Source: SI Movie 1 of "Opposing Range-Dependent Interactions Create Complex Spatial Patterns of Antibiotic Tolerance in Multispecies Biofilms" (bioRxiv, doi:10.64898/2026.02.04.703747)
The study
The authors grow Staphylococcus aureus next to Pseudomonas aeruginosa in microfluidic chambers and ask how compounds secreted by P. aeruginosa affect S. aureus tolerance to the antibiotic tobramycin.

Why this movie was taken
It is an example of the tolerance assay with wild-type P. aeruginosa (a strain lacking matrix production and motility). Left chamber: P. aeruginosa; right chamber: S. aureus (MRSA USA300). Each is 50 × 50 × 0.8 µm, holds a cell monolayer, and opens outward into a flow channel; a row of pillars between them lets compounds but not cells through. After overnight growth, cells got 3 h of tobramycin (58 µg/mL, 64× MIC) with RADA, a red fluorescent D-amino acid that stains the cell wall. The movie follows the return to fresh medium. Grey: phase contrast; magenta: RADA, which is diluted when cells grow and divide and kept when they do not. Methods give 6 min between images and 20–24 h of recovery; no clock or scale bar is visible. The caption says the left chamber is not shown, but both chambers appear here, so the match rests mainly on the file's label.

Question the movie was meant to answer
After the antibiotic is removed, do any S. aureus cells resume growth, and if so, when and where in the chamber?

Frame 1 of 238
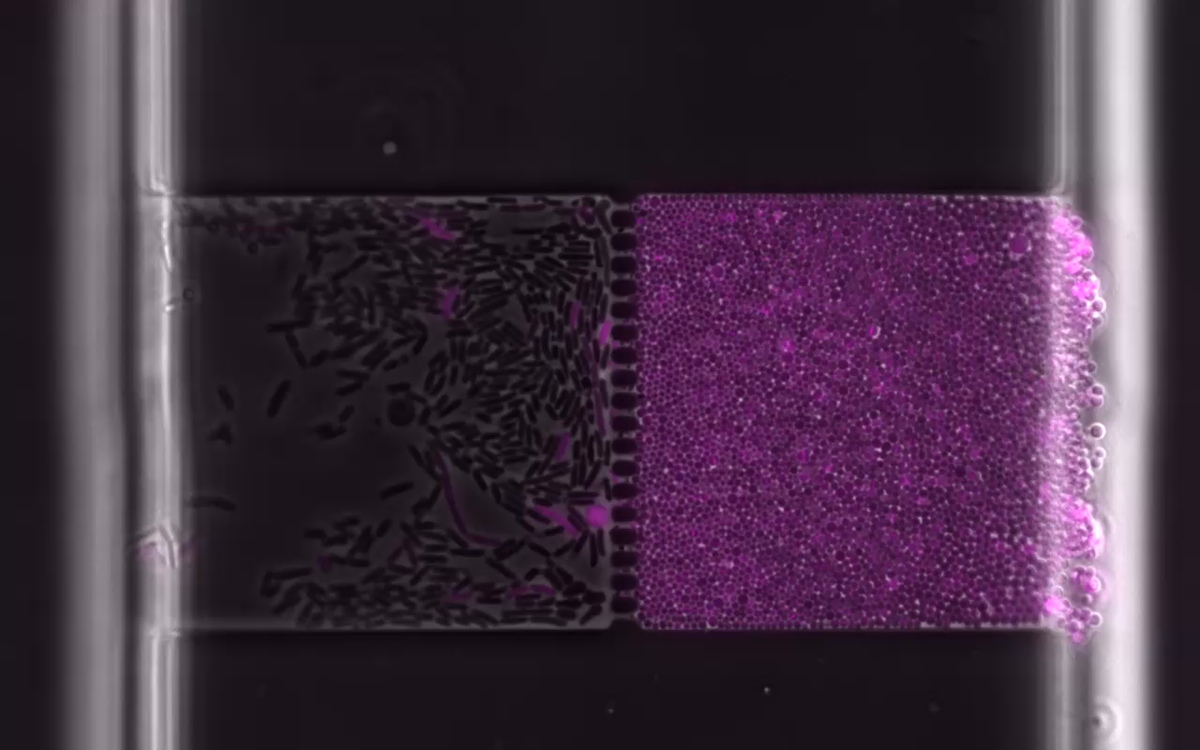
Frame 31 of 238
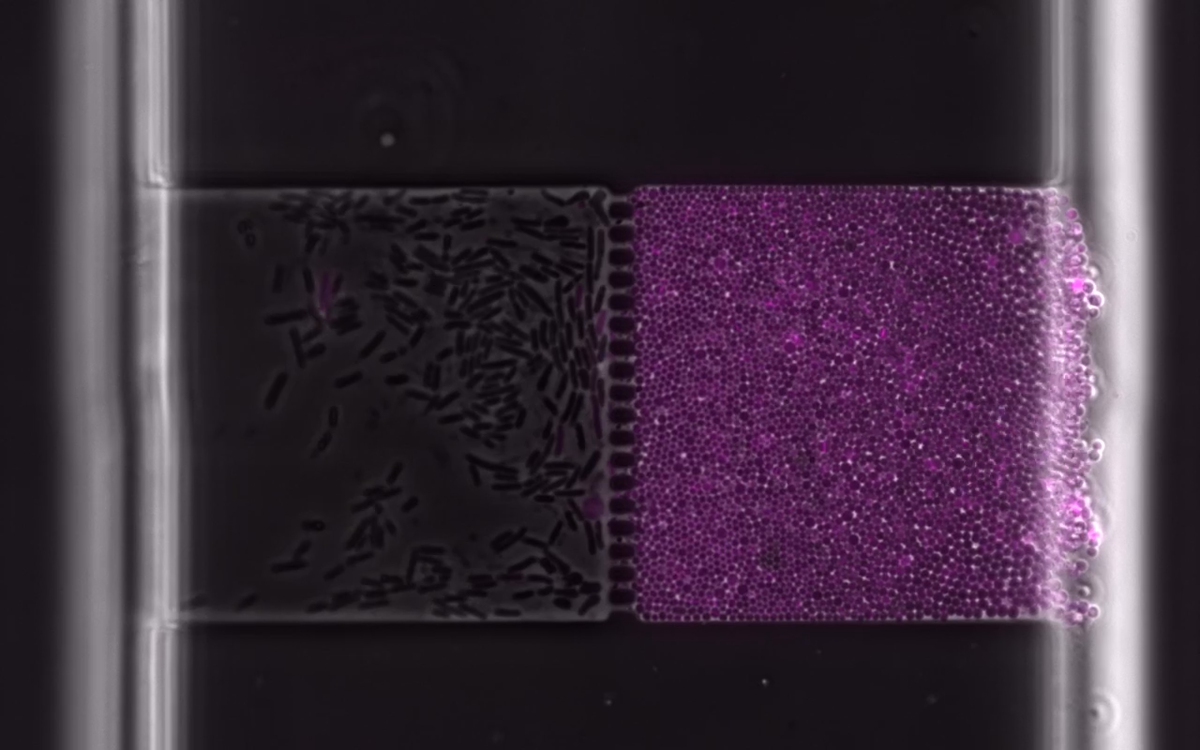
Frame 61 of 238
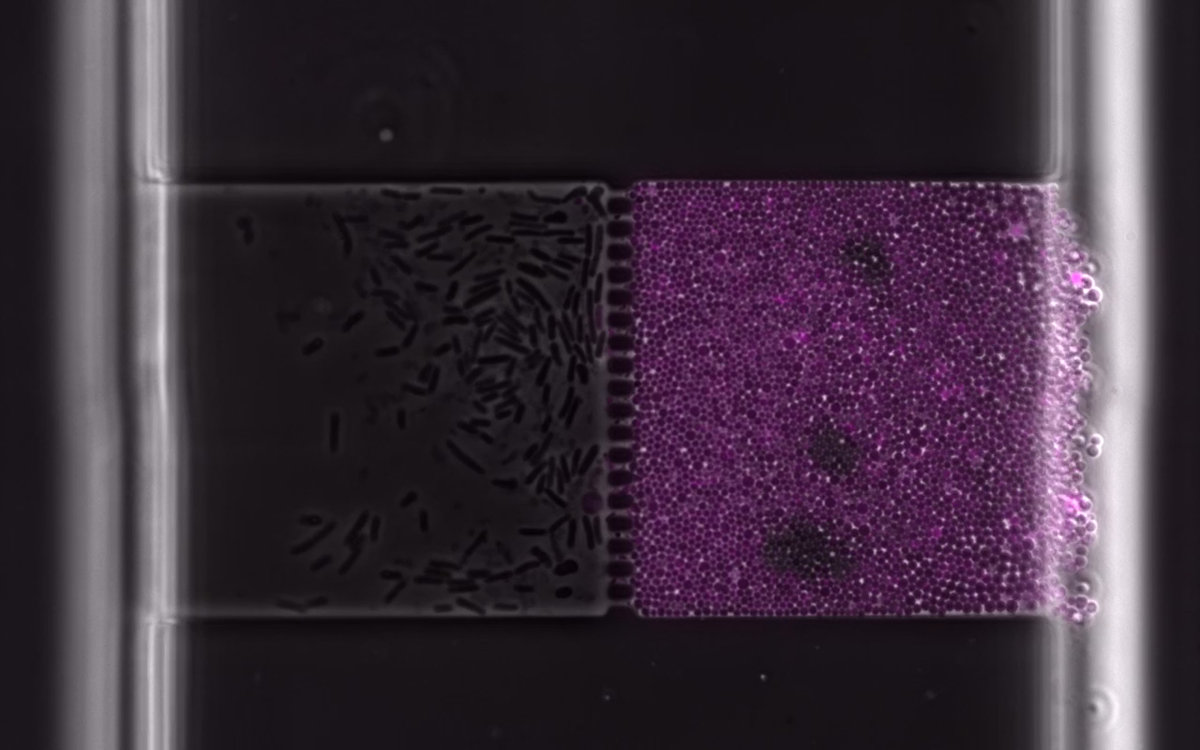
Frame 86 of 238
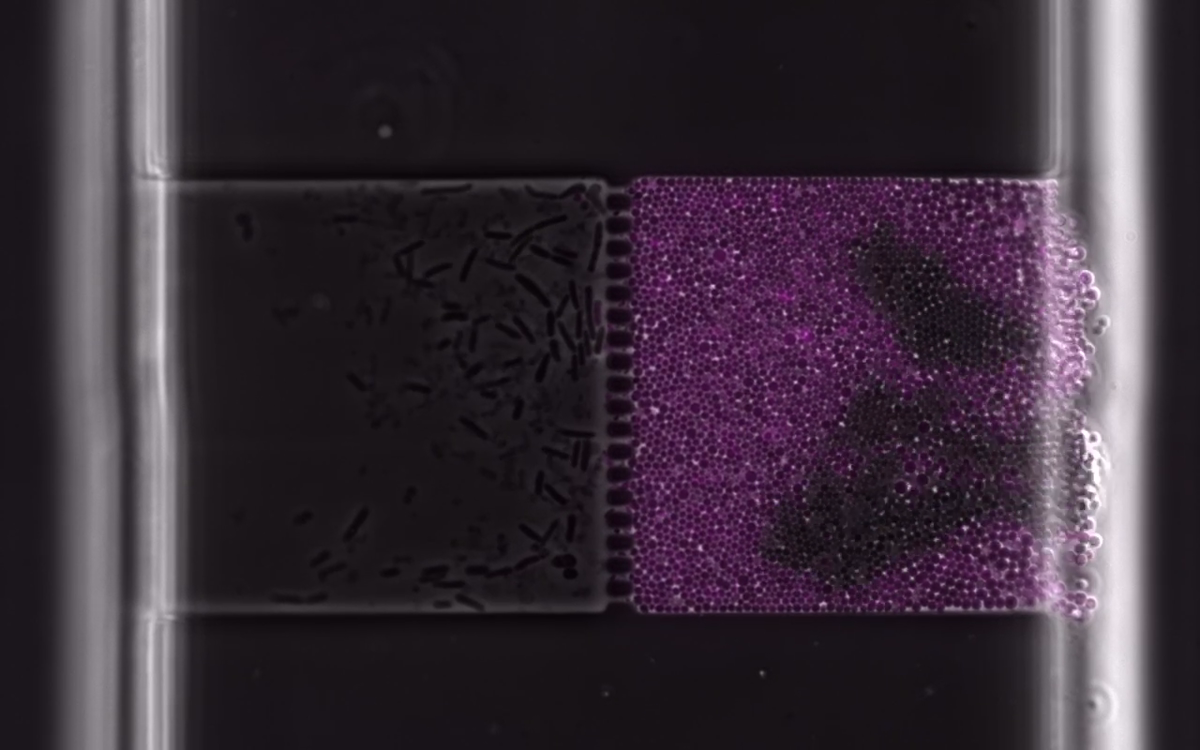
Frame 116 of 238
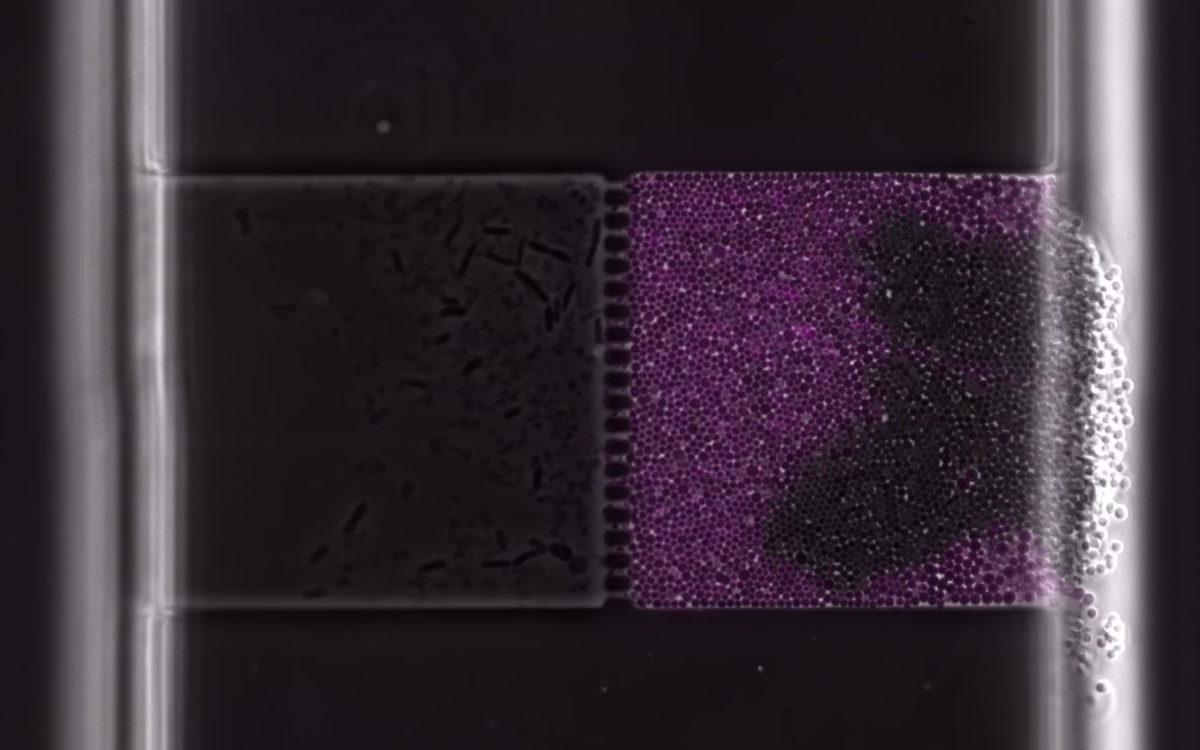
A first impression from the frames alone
A giant RADA-filled coccus appears to collapse into a star-shaped remnant without shedding its label. Seen: in frames 1-14 one smooth, round labelled body about twice as wide as its neighbours sits in the packed monolayer. From about frame 21 it loses its round outline. By frames 41-61 it is a pointed, star-like labelled patch moulded between surrounding cocci, in the same place. The notes do not mention it. Inference: a swollen or wall-deficient S. aureus, or a division-blocked cell, lost turgor and left a deflated sacculus that neighbours pressed into the gaps. If so, this is a dateable single-cell death (roughly 2-4 h after washout at 6 min per frame), which retained RADA alone cannot show. It would also show that dead envelopes can keep their label for hours. A vacuole-like pocket of labelled debris, or a cell on top of the monolayer, is also possible.

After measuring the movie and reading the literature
A giant dye-labelled coccus slowly empties and collapses
About three hours after the antibiotic was washed away, one oversized round cell in the Staphylococcus chamber shrank, lost its dark appearance over about an hour and became a star-shaped patch between its neighbours, while keeping nearly all of its dye across that change.

No test here can prove death, membrane leakage or species: the movies carry no viability, cytoplasmic or species marker. Frequency is also unknown, because my automatic searches failed their checks. What follows rests on one giant body.

The first reader saw a real event. At the upper mouth of the S. aureus chamber sits a smooth, dark, RADA-bright disc about 2 µm across, about twice as wide as the cocci around it. It first shrinks, from about 17.5 to 15.5 pixels between frames 16 and 22, while as dark as its neighbours. It then loses phase density, from grey level 31 to 71, with 10, 50 and 90 per cent reached at frames 28, 33 and 37: 54 minutes at six minutes per frame, roughly three hours after washout. As it pales, the outline becomes star-shaped, with concave sides fitted to neighbours. Local RADA barely changes across the loss (6526, 6522, 6173), although it varied earlier (5711 at frames 16-22) and fell to 4402 by frames 70-74. Regrowing cells later push the patch towards the channel. Stable sharpness excludes focus.

The best reading, about 75 per cent, is an oversized S. aureus cell that lost its contents and left a collapsed, labelled wall. Why it was giant is untested. A wall-deficient form is disfavoured by strong label. A stray rounded P. aeruginosa is less likely: the round body seen in that chamber carries almost no RADA and vanishes in one interval, but some objects there are brightly labelled, so this is not excluded.

The full sequence was seen in 0 of 2 other movies. In Movie 2, without P. aeruginosa, 1 of 1,307 tracked cells went dark to grey. It was smaller, changed in one interval, showed no prior shrinkage, and its RADA was below its surroundings, so it supports sudden phase loss and not the slow, label-keeping collapse. Pale star-shaped patches also occur there, with unknown origins.

I found no report of this in the searched text, Fig. 1 or Fig. S4; Figs 2-5 and other SI images were not opened. The 8 µm nearest the channel, where this cell lies, is excluded from the paper's analysis. The nearest opened paper shows aminoglycoside-induced condensation and lysis in E. coli; S. aureus mutant ghosts are also known. What remains new is one dated example. It suggests, without measuring how often, that a retained wall dye need not mean an intact cell. Propidium iodide or a cytoplasmic reporter would test the death claim.

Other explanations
1. Focus change, drift or device feature: under 2%. Neighbours stay sharp and dark, and the object moves and deforms.
2. Cell or clump above the monolayer: about 4%. The 0.8 µm ceiling and single sharp rim argue against it.
3. Pocket of labelled debris from the start: about 5%, because it begins as dark as neighbouring cells. A second labelled patch just below-left is irregular and bright from frame 1, so such patches need not come from giant cells.
4. A rounded P. aeruginosa cell on the wrong side of the pillars: about 10%; no species marker tests it. A round body about 3-3.5 µm wide exists in the P. aeruginosa chamber with almost no RADA (7-8 against 5-8 background); it vanishes between frames 17 and 18, leaving faint debris. Against this exclusion: some objects in that chamber are strongly RADA-labelled, so label alone does not prove species.
5. Division into smaller cells: about 4%. No septum or dark daughters seen.

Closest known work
Nearest opened: PMC8055701 (Wong 2021, passages): aminoglycosides make E. coli condense its cytoplasm and, in some cells, go wholly phase-light (lysis) through membrane damage; also reported in B. subtilis. Same: drug class and phase-light end state. Differs: drug present rather than washed out, discrete parts of cells turn light over ~1 min, no wall label, no giant cell.
PMC6760813 (passages): phase-contrast time-lapse of spontaneous lysis, and ghosts by electron microscopy, in S. aureus clpX mutants; wild type under 2% lysed. Differs: mutant, no aminoglycoside, split walls.
Titles or abstracts only: PMC6168285 (GpsB: enlarged cells on overproduction, lysis on depletion) and PMC6851548 (SosA blocks S. aureus division).
What is left as new: one RADA-labelled S. aureus-chamber giant seen emptying slowly after tobramycin washout. Not found in nine searches.

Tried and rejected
Automatic detector of pale flat patches: unspecific, marked gaps and blurred cells; counts not used.
Dark-to-pale tracker: main movie 12 hits of 1,107 tracked cells, strips mostly tracking slips, none accepted; Movie 2, 1 hit of 1,307, accepted by eye. The giant lay outside the tracked margin, so this test had no positive control in the main movie and its low count is not evidence of rarity.
Giant-cell template: swamped by false hits, missed the known giant because the searched area began below it, and its output was cut off before Movie 3; no rarity is claimed.
First ray-based diameter: failed on control cells, replaced.
A neighbour swelling into the space: the tracked neighbour stayed 7-8 px, though the last (frame 75) position jumped 3.6 px and a cell beside the patch looks larger by eye at frames 61-75, so this is not settled.

